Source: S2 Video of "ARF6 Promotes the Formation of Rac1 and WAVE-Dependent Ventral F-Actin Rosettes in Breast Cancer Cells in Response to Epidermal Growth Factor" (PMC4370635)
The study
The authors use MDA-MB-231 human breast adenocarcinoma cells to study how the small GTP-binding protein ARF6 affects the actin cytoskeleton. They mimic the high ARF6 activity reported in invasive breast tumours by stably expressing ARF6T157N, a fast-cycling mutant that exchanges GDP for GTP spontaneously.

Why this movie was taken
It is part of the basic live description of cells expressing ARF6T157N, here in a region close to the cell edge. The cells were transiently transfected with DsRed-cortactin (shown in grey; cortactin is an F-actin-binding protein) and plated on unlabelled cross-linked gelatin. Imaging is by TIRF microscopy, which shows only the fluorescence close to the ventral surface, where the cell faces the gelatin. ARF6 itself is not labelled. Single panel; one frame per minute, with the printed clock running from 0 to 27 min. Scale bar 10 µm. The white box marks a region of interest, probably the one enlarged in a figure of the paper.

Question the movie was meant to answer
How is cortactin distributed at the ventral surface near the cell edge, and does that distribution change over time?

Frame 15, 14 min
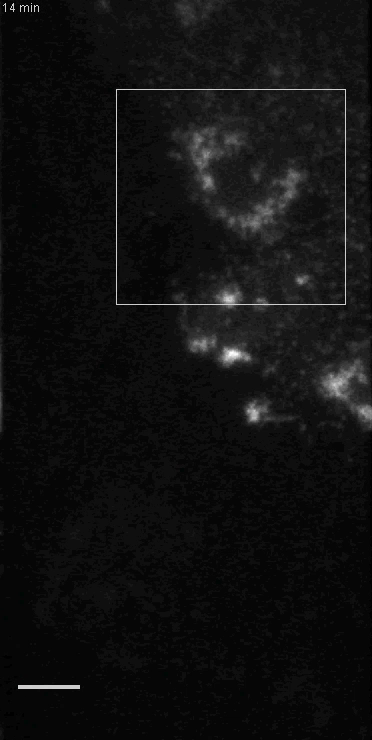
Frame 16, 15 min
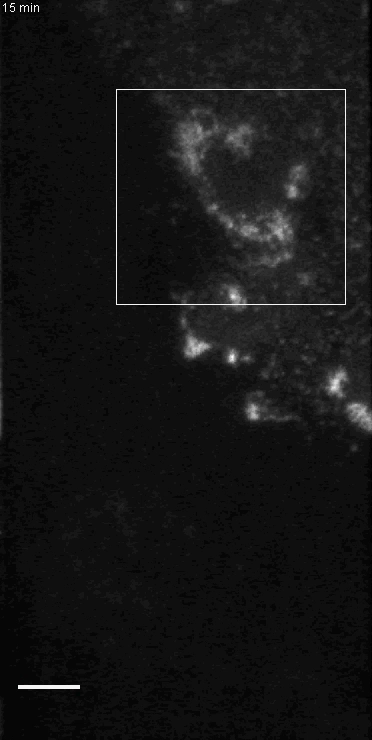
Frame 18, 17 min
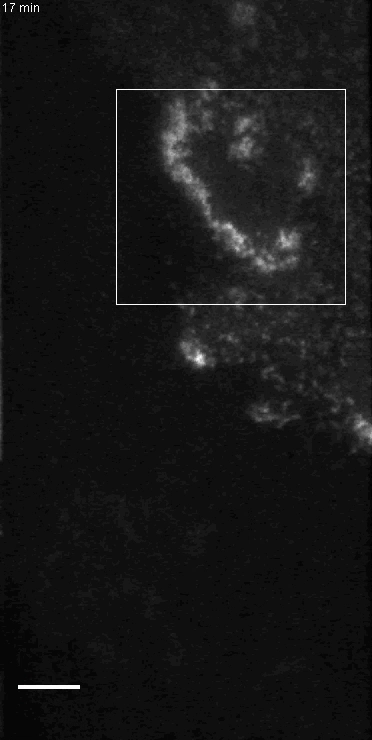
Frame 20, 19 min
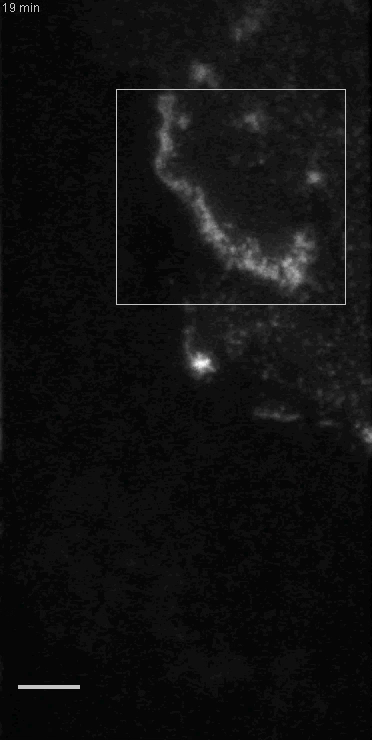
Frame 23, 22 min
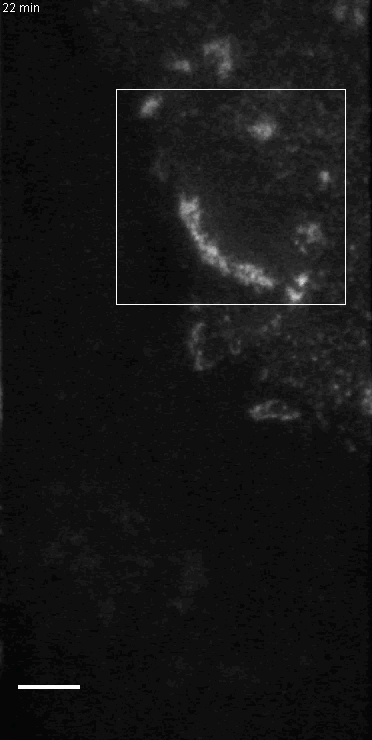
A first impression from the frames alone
Two remnants survive behind the front, drift inward side by side for over 10 min, then re-enlarge as the front collapses. Seen: the inner patch behind the front can be followed at almost every minute from 14 to 27 min, and the deep patch from 15 to 27 min. Both shrink to small foci at about 18-21 min. Both move away from the open margin at roughly 0.7 µm/min (my estimate from the scale bar), and both enlarge between 22 and 25 min while the front dies. This corrects my note at 22 min: the hook was not a new site but an old focus growing again. Inference: parallel drift at similar speed could be retrograde flow of the cortical actin network carrying long-lived nuclei, not outward wave spread as I wrote. The shared re-growth could follow release of a limiting actin component by the dying front, or the end of a local refractory period. Long-lived embers do not fit a simple wave that fully clears its wake.

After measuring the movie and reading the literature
Ring fragments behind a front keep moving inward
Two small cortactin patches behind a wave front in one cell really do persist and move inward for over ten minutes; one of the two is best read as a piece of the ring's rear side still spreading outward, while the other, and the cause of the movement and re-growth, remain unsettled.

The first reader saw two patches survive behind a cortactin front, drift inward side by side, and re-enlarge as the front collapsed, and proposed retrograde cortical flow. Two tests come first because they limit every answer: at one frame per minute nobody can see whether material inside a patch moves with it, and this is one cell, two patches and one collapse.

Persistence and drift hold for 2 of 2 patches. After correcting for frame-to-frame display scaling, they move at 0.68 and 0.65-0.77 µm/min, 12.4-13.1 µm apart in the last eight frames. Clear re-growth holds for 1 of 2: the deep patch falls to 2.0 µm² at 22 min and reaches 20.6 at 26 min. The inner patch rises briefly, then splits.

Flow at patch speed is not supported. Puncta around the patches, with bright structures masked, correlate best at zero shift, also after removing the mean pattern; synthetic drift moves the peak as expected. The test has holes. Part of the zero peak is fixed pattern, and unmasked windows near the patches lean slightly in the drift direction. Slow flow remains possible.

For the deep patch, wave spread is the better account. It is the right-hand end of the U-shaped ring before it breaks away, it moves steadily away from the ring's centre, and the front moved the opposite way over the first minutes. One ring in a second ARF6T157N cell (S1) also breaks into diverging pieces, judged by eye. For the inner patch the evidence is split: after 18 min it moves mostly along the ring, and the two patches do not separate as radial expansion predicts. The front itself stalls at about 18-21 min while the patches go on. I therefore give wave spread about 75% for the deep patch, 55% for both, and flow about 20%.

The link between re-growth and front death is weak. The deep patch shrank for three minutes after the front peaked, a separate lower-right region grew more over the same minutes, another piece vanished, and total bright area fell. Competition, recovery and coincidence are untested.

The paper reports outward-expanding rosettes that merge with the edge, and Fig 1D shows this region with arrows on the spot and front only. The nearest opened work, on ventral waves in U2OS cells, already has moving spots at overlapping speeds with stationary integrin speckles. What is left as new is small: long-lived patches behind a front, one of which re-grows.

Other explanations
1. Retrograde cortical flow carrying long-lived foci, about 20%. For: similar velocities, near-constant spacing, A's non-radial path, positive skew in unmasked profiles. Against: masked puncta peak at zero shift; an artificial field drifting 4 px/frame, mixed in at equal weight, moves the peak to +4 (unmasked version only). Slow flow of 0-2 px/min, flow felt only by the patches, or puncta not attached to the cortex are not excluded.

2. Cell retraction or stage movement as the sole cause, about 4%. Most surrounding texture is stationary; late margin retraction is visible but was not measured.

3. Serial appearance of unrelated sites: about 5% for B (smooth kymograph track; fit residual SD 0.21 µm, frames 17-24), about 25% for A after 24 min, when it splits.

4. Re-growth through a limiting component released by the dying front, about 15%. For: B and the lower-right region grow while the front falls. Against: B shrank for three minutes after the front peak; A's rise is weak and brief; a third piece vanished; bright area in view fell from about 168 µm² (19 min) to 84-105 µm² (23-27 min), although the image edge cuts the field. One event.

5. End of a local refractory period, or independent fluctuation: not separable from 4 here.

6. Display scaling or focus: scaling is real, but B's growth in frames 23-26 falls within one shared scale, and the front dims meanwhile.

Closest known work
Nearest: PMC3206032 (opened, passages): ventral F-actin waves in U2OS cells as spots, moving spots and semicircular waves, 1.61 ± 1.06 µm/min; integrin waves live 6.9 ± 3.2 min; integrin speckles inside stay still, and the text attributes propagation to polymerisation and treadmilling. Same: travelling ventral actin patches, speeds within range. Differs: cell type, no ARF6 mutant, shorter lifetimes. What is left as new: two patches in one cell travelling for at least 12 min behind a larger front, one of them clearly re-growing.

PMC4370635 (source, opened): outward-expanding rosettes from a focal start; rear side not described.

PMC5765046 (opened, part): podosome rosettes dividing by fission in Src-transformed fibroblasts, dividing rosettes more motile; lifespans of hours, suppressed by a myosin inhibitor.

PMC2851664 (opened, passages): Dictyostelium circular waves that change direction and propagate by treadmilling.

PMC5904302, PMC7140849, PMC3669376: search openings only, not opened.

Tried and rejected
Stage drift. Display scaling as the source of growth. Strong flow at patch speed, by puncta correlation with outside-cell, mean-subtracted and synthetic-drift controls; the synthetic control was run on the unmasked version only, and negative shifts were not scanned for the mean-subtracted one, so the test is incomplete. Conserved total cortactin-rich area (it fell, but the field is cut). Fixed-disc intensity for A was contaminated by neighbours. An automatic patch tracker broke tracks (median life 1-2 frames) and picked up the printed box in S1; it gave no independent support for the S1 divergence and was not used. One S1 kymograph band was spoiled by the box line. Not run: patch tracking or puncta analysis in S1, S5 or S7; margin retraction measurement.

